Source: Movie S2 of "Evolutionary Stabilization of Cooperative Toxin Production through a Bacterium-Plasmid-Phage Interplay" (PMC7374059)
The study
The authors use fluorescent reporters, time-lapse microscopy, mathematical modelling and genome comparison to ask how production of the toxin colicin Ib and prophage-mediated cell lysis are related in Salmonella enterica serovar Typhimurium.

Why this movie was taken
It shows the prophage-cured strain (ΔPh), for comparison with a wild-type movie. The bacteria carry a plasmid with GFP under the promoter of the colicin Ib gene (Pcib gfp); green reports activity of that promoter. They grow in a CellASIC ONIX microfluidic chamber at 37°C. Stated medium order: LB for 3 h; LB + DTPA (100 μM, iron chelator, to induce cib) for 20 min; LB + DTPA + mitomycin C (0.5 μg/ml, DNA damage, SOS response) for 20 min; then LB + DTPA. The blue label gives the medium, the black clock hours:minutes (00:00 to 06:50), one image every 10 min. The frames supplied show merged bright-field and GFP; the caption also lists a GFP-only part, not seen in them. 100× objective; no scale bar.

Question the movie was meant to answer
How do reporter expression and the fate of individual cells change over time in bacteria without prophages as the medium is changed?

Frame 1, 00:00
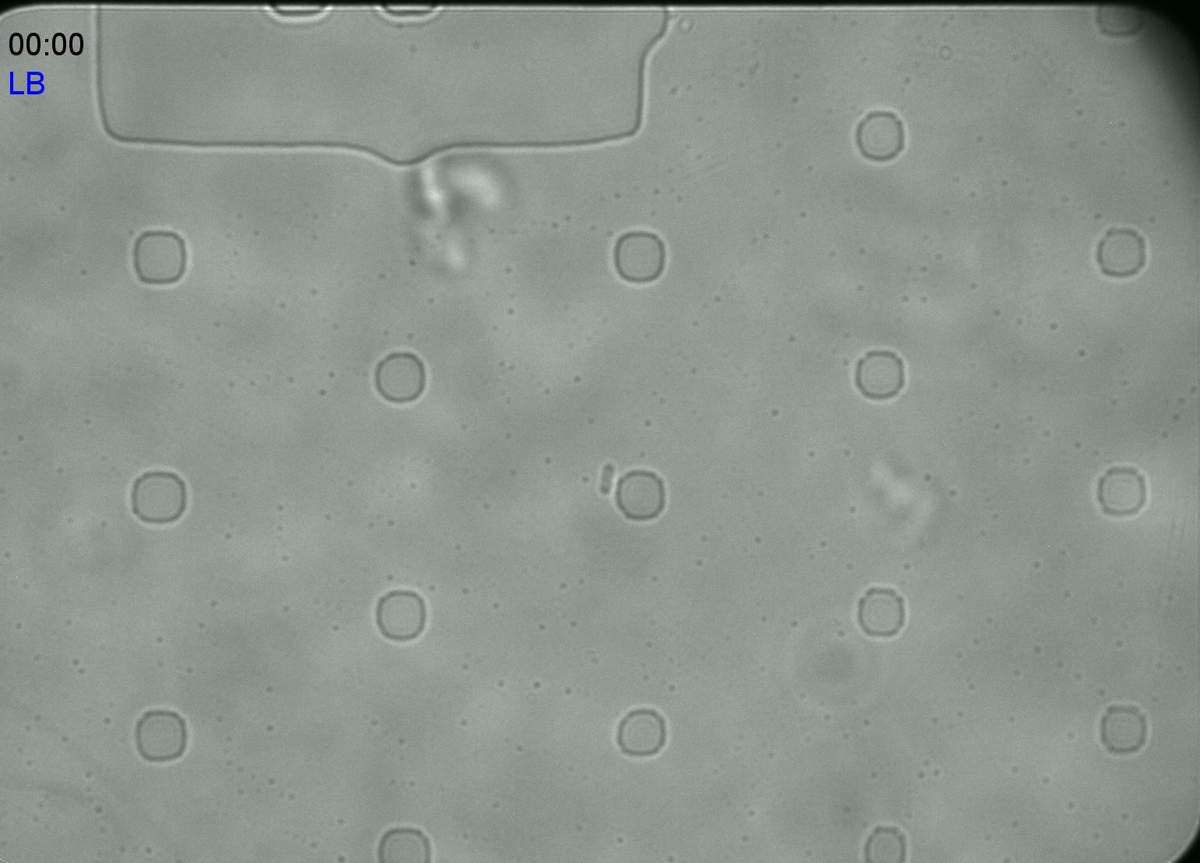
A single founder cell of *Salmonella* lies beside one of the chamber's support posts, in rich LB with neither stress applied, so its descendants should form a nearly clonal microcolony. The rod is short, with a faint waist that may be an early division site, though one image cannot establish that. It shows no GFP above background, so the colicin Ib promoter is silent or too weakly active to detect here.

From other work, two repressors hold this promoter down: Fur, which represses when iron is plentiful, and LexA, the SOS repressor. DTPA should deprive the cells of iron and relieve Fur. Mitomycin C damages DNA, activating RecA, which triggers LexA self-cleavage. Colicin Ib is a pore-forming toxin that kills related bacteria lacking its immunity protein, but its operon has no known lysis gene of its own, so how the toxin leaves the producer is an open question.

The same SOS signal normally awakens *Salmonella* prophages, whose holins and endolysins burst the host. This strain lacks them, so the experiment can separate promoter activation from phage lysis: will cells that switch on the reporter survive, filament or still lyse? GFP reports promoter activity, not toxin release.

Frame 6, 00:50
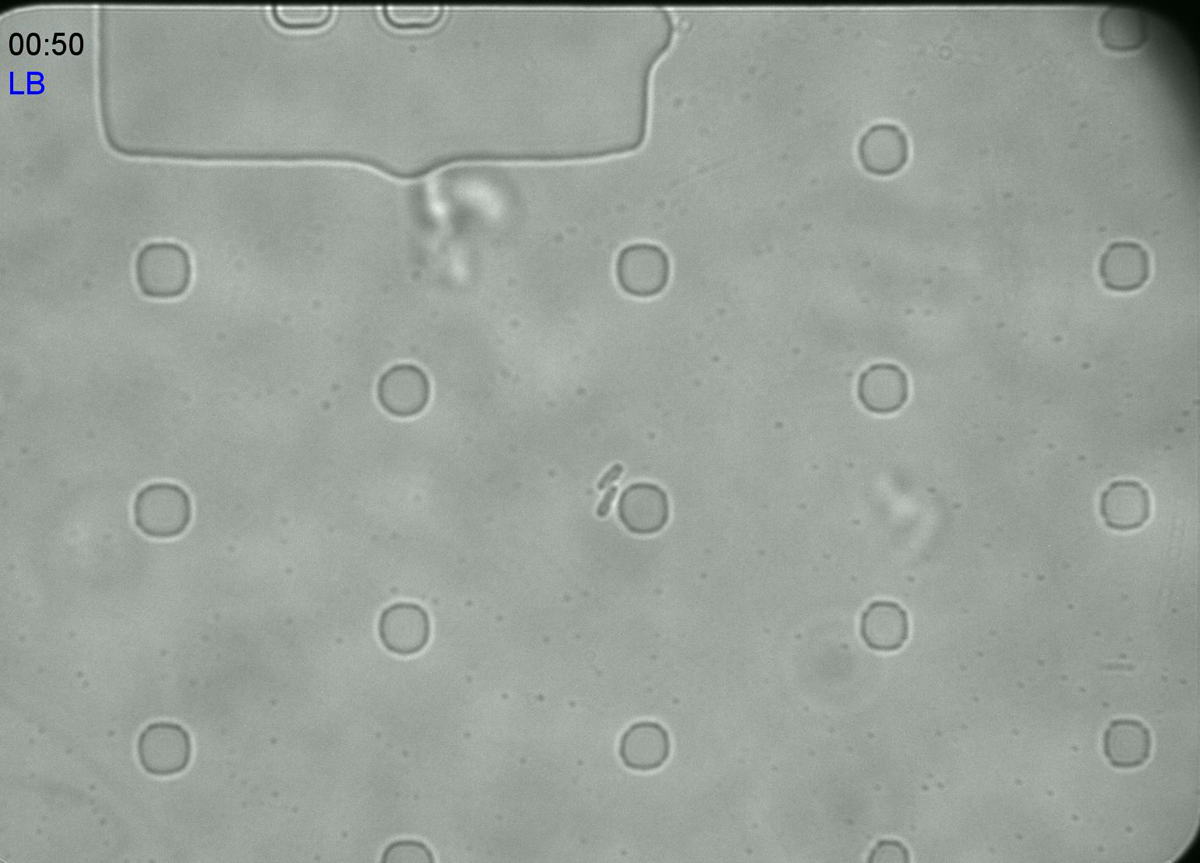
The founder is growing and has divided once, so nutrients from the LB are going into elongation and septation. It lengthened over the first 20 minutes, pinched near its middle, and by 00:30 was two rods meeting at an angle. That supports the faint waist noted at the start as an early division site. By 00:50 each daughter is about as long as the founder was and they have begun to slide past each other, probably because both elongate while still touching at their poles.

Total cell length has roughly doubled in 50 minutes. That is slower than *Salmonella* usually manages in LB at 37°C, so the founder may have been leaving lag phase.

Neither daughter shows detectable GFP, as expected if Fur and LexA still repress the promoter. Division at ordinary length also argues against a strong SOS response, in which SulA would block FtsZ and cells would filament.

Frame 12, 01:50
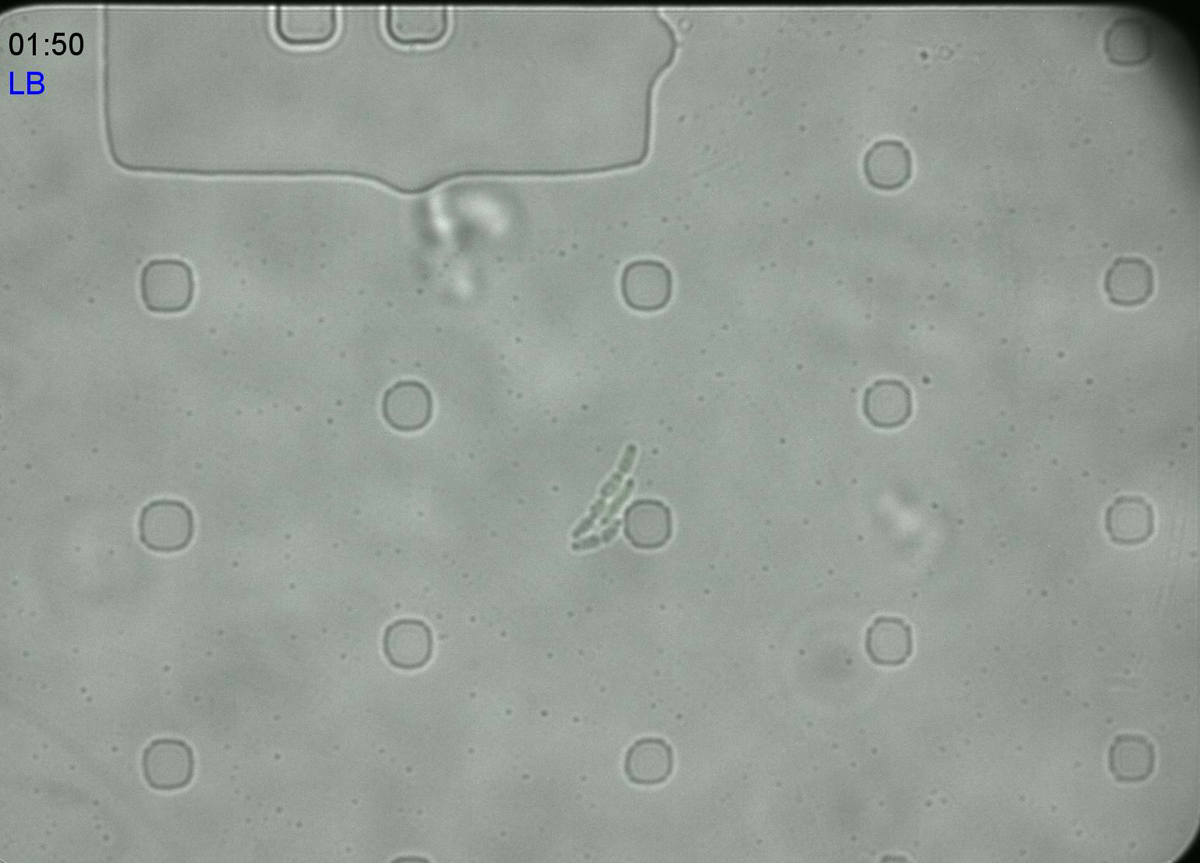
The microcolony is growing exponentially in LB. The two daughters have become roughly seven or eight short rods, and total cell length has risen a little over threefold in an hour, a doubling time of about 35 minutes. That is faster than the first 50 minutes and supports the guess that the founder was leaving lag. New cells first stay end to end, then buckle and slip into neighbouring files as elongation pushes them against one another and the post.

From 01:10–01:20 a faint GFP signal appears in a rod beside the post, and by 01:30 in several cells at the middle of the cluster, before any DTPA or mitomycin C. It recurs in every frame after that, so it is probably real although weak; the slightly greener field at 01:50 does not explain it. It probably reflects leaky or sporadic promoter activity, when Fur or LexA briefly leaves the operator or a cell has a little spontaneous DNA damage. In other work about 1% of *Salmonella* carrying a multicopy version of this reporter were GFP-positive in plain LB (PMC4675545). The cells still divide at ordinary length, so strong SOS is unlikely, and none has lysed.

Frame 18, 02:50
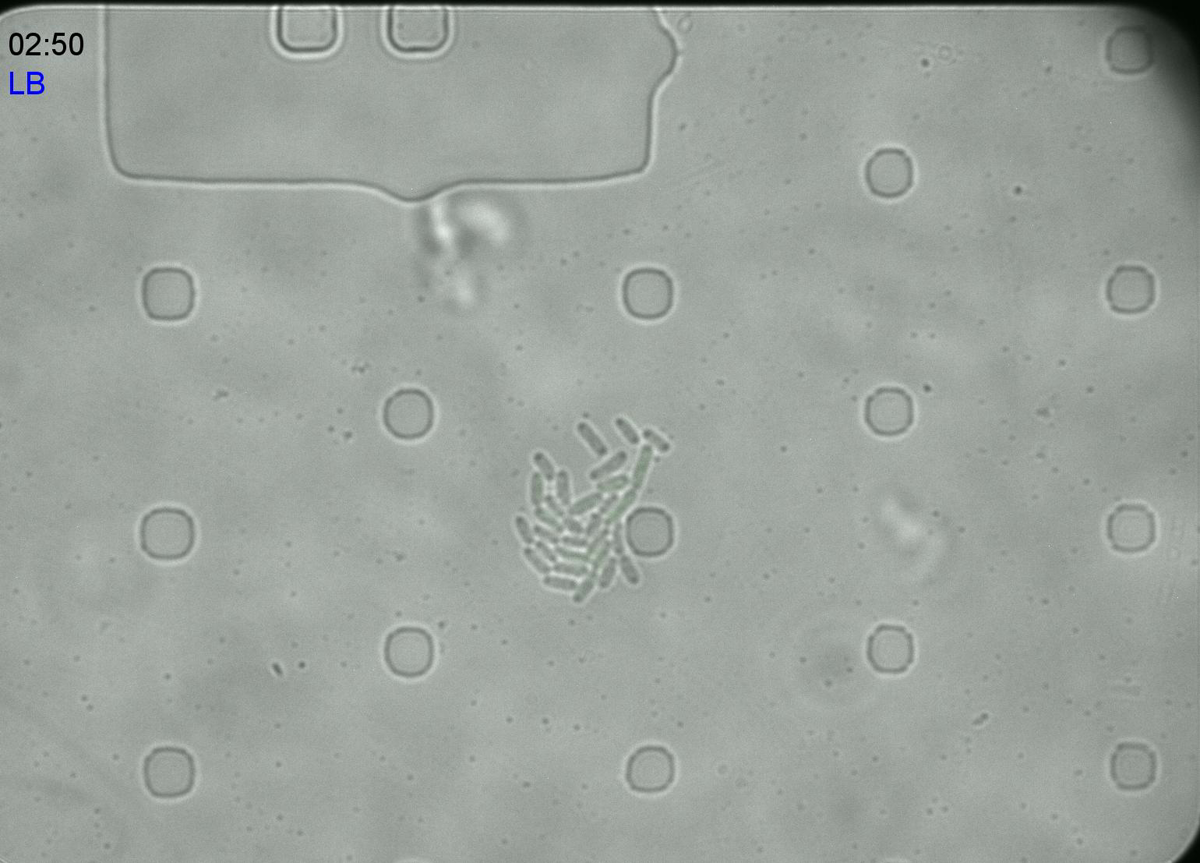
The microcolony is still growing exponentially in LB, from seven or eight rods to about 30 in an hour. That is nearly two doublings, roughly 30 minutes each, slightly faster than before, so the cells now look fully out of lag. They spread as a single layer, fanning away from the post that blocks one side. By 02:10 one rod had come loose and founded its own file, and at 02:50 several cells at the colony's tip lie apart and turned, as daughters slip free after septation.

The tentative early GFP signal now looks more credible: it recurs in the file beside the post while most siblings stay near background. Nearly clonal cells in the same medium therefore differ in promoter activity, probably through brief derepression or inherited stable GFP. One weakly positive rod above the post is somewhat longer than its neighbours, perhaps from mild spontaneous SOS or simply being close to division. None has lysed, giving a healthy baseline before DTPA.

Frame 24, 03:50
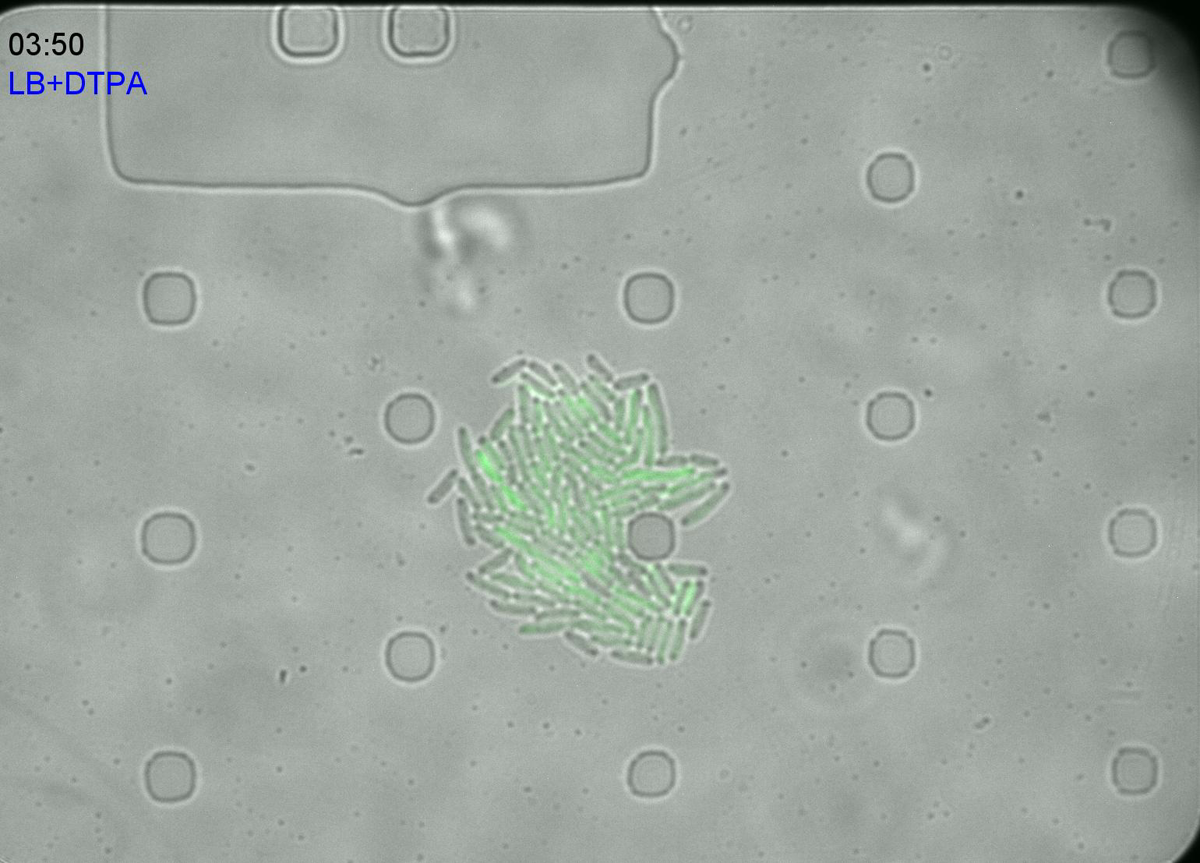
The colony is switching on the colicin Ib promoter while it keeps growing. The response is delayed. During 20 minutes of DTPA alone GFP stays faint and patchy, it rises slightly during mitomycin C, and only at 03:40 and especially 03:50, after the drug is washed out, do most cells glow clearly. Probably Fur lifts as iron runs short, then LexA is cleaved as mitomycin C cross-links DNA, but GFP maturation lags, so the frames cannot separate the two inputs.

Induction is uneven. Descendants near the weakly positive group above the post are among the brighter cells, while a bright pair on the opposite flank emerged without an obvious early signal. Several rim cells remain dim.

The colony grew from about 30 to well over 100 rods, so growth has hardly slowed. Some rods now look longer, perhaps the start of SulA-blocked division. No lysis is evident. The longer rod noted at 02:50 had given way to ordinary-length rods by 03:10, favouring imminent division over SOS.

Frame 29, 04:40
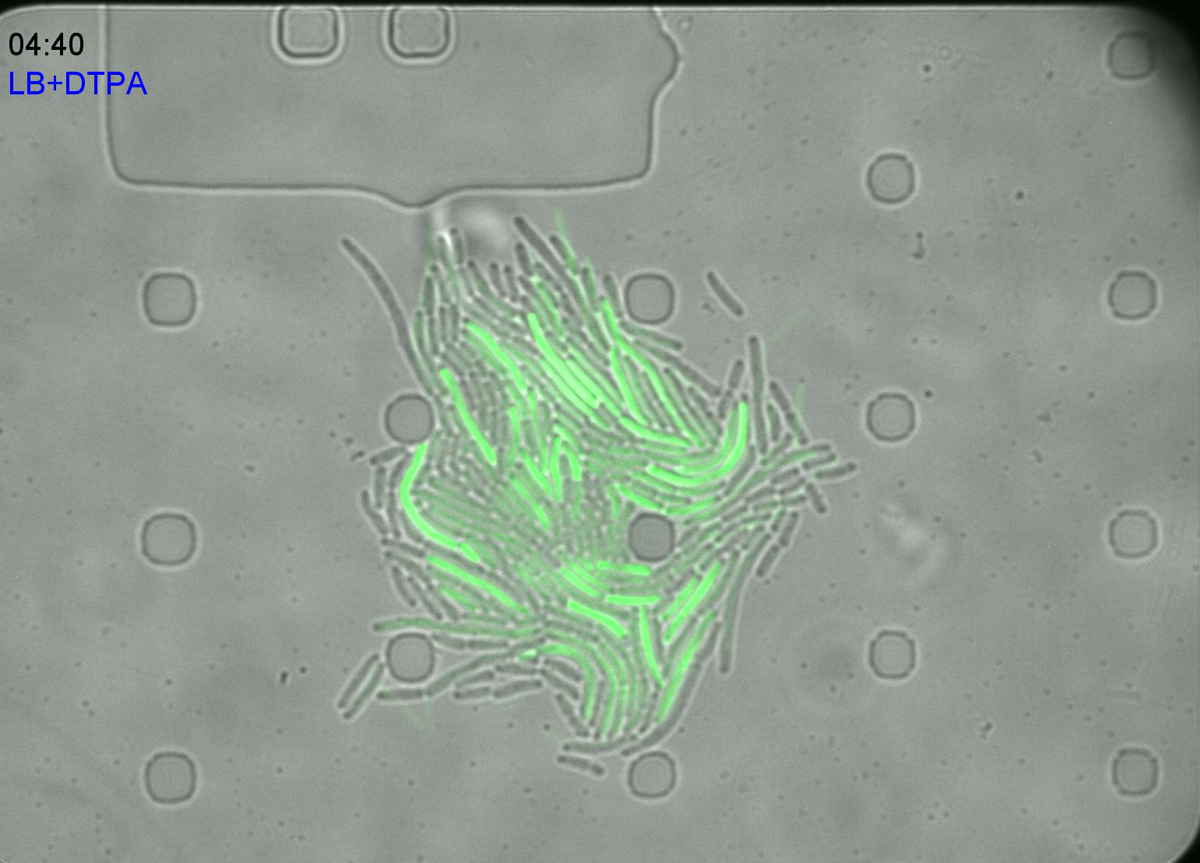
The colony is splitting into strong and weak responders, and many strong responders are filamenting. Until about 04:10 GFP rises gradually across most cells. From 04:20 individual rods pull ahead, and by 04:40 brilliant filaments several times the usual length curve between short, dimmer siblings. One cause could explain both traits: cleaved LexA would release the colicin promoter and also *sulA*, whose product blocks FtsZ, so damaged cells elongate without septating. The link is loose, since some long cells at the rim are dim and some short ones are bright.

The divergence comes well after mitomycin C was removed, so unrepaired lesions probably sustain SOS while DTPA keeps Fur relieved. Uneven damage or repair may separate the siblings.

Colony area rises roughly 2.5-fold, so biomass growth continues. The brightest filaments remain intact and no lysis is evident, so strong promoter activity has not yet been lethal. Faint GFP streaks beside rim cells probably reflect movement between exposures, not leakage.

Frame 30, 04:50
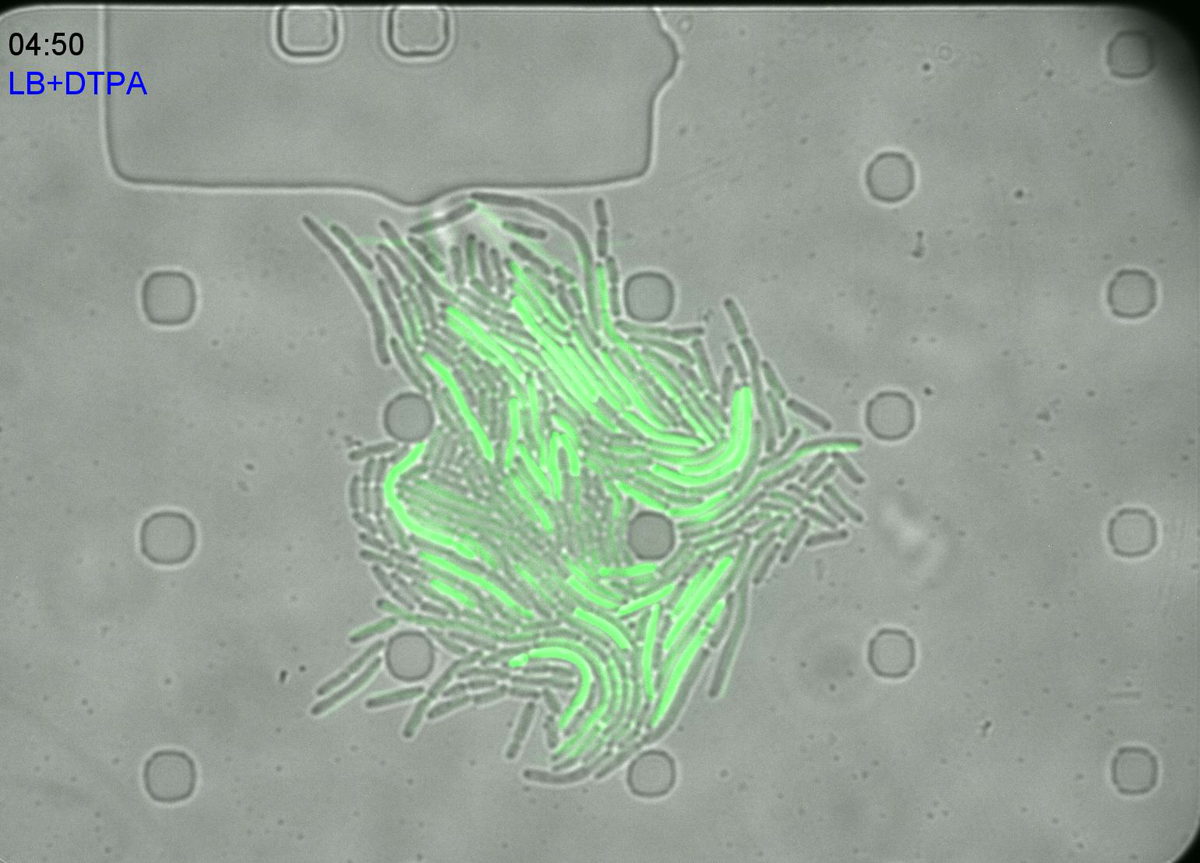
At least some strong responders are still making reporter faster than growth dilutes it, about 70 minutes after mitomycin C should have left the medium. The hooked filament in the lower colony shows it best: much of it was only moderately fluorescent at 04:40, and by 04:50 it is brilliant while also longer. The promoter is therefore probably still active, with LexA kept low by unresolved damage and Fur kept off by DTPA, although late maturation of earlier GFP could contribute. The brightest filaments already saturate the image, so it cannot show whether they are rising or falling.

The weak responders are moving the other way. GFP among the packed short rods near the central post peaked around 04:10–04:30 and has since dropped by about a quarter, probably because growth dilutes it faster than it is replaced. Many rim rods are of ordinary length or visibly pinched, suggesting mild or repaired damage and continued division. A few long rim cells remain dim, so filamentation still does not guarantee strong expression.

The hooked filament has also pinched off a short bright piece at one tip, so division is not wholly blocked even in a strong responder. I see no lysis: the bright filaments I can follow remain intact and retain their GFP.

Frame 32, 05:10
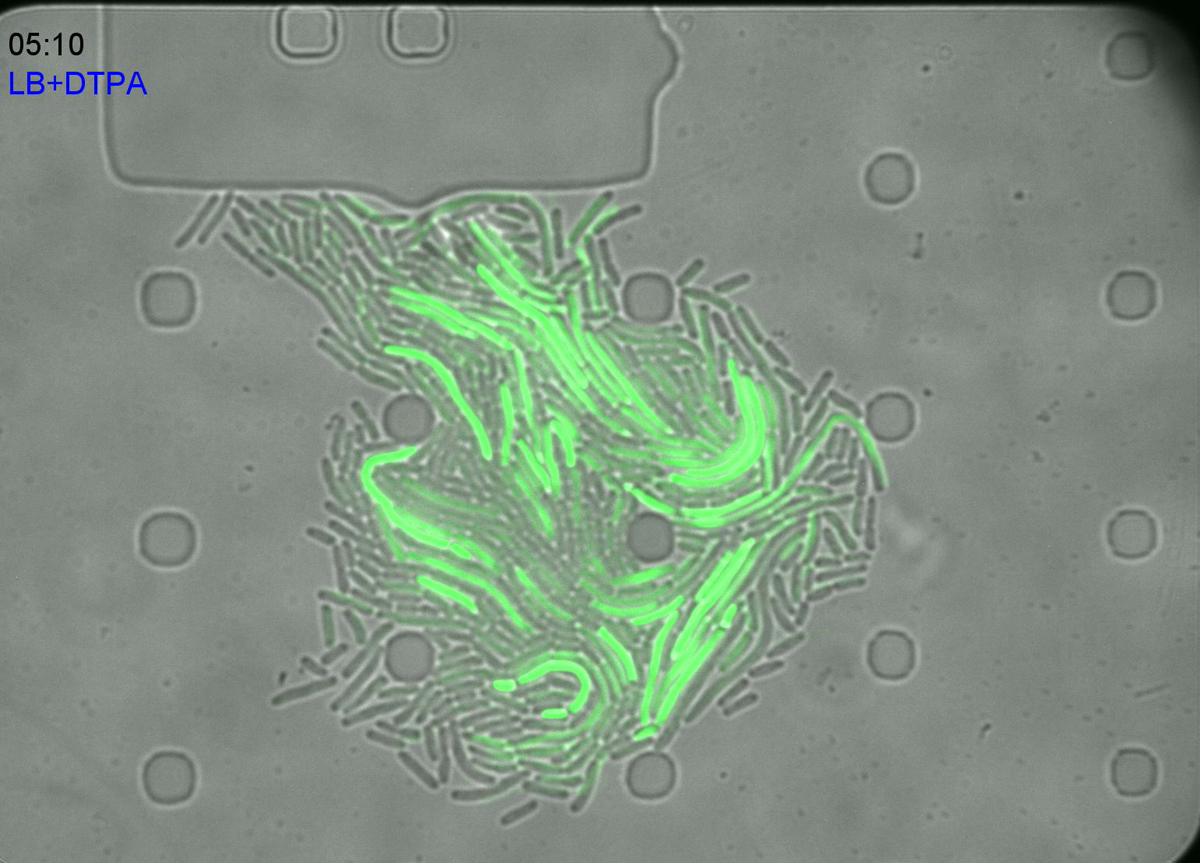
Some bright filaments are dividing at their ends while their middles stay undivided. The hooked filament in the lower colony had one short segment marked off at its tip by 04:50; by 05:00 short bright cells lie off both ends, and by 05:10 another lies at the lower end of the neighbouring bundle. Each is only about half as long as an ordinary rod here. Z rings probably form near the poles, away from the unsegregated or damaged DNA in the middle. Such a piece could be a healthy bud carrying repaired DNA, but it could also carry none: in *E. coli*, arresting replication gives both filaments and DNA-less cells (PMC7376268). Only later growth could tell.

Other strong responders continue to elongate without visible septa. The filament buckling around the right-hand post grows markedly brighter as it lengthens, from a dim cell at 04:50, which again suggests a promoter still active. Around them, mostly dim, ordinary-length rods multiply and widen the rim, and a long dim cell at the upper left has separated into shorter rods. Because these weak responders divide faster into new cells, they make up a growing share of the population by number.

Bright cells keep their GFP, and no lysis is visible.

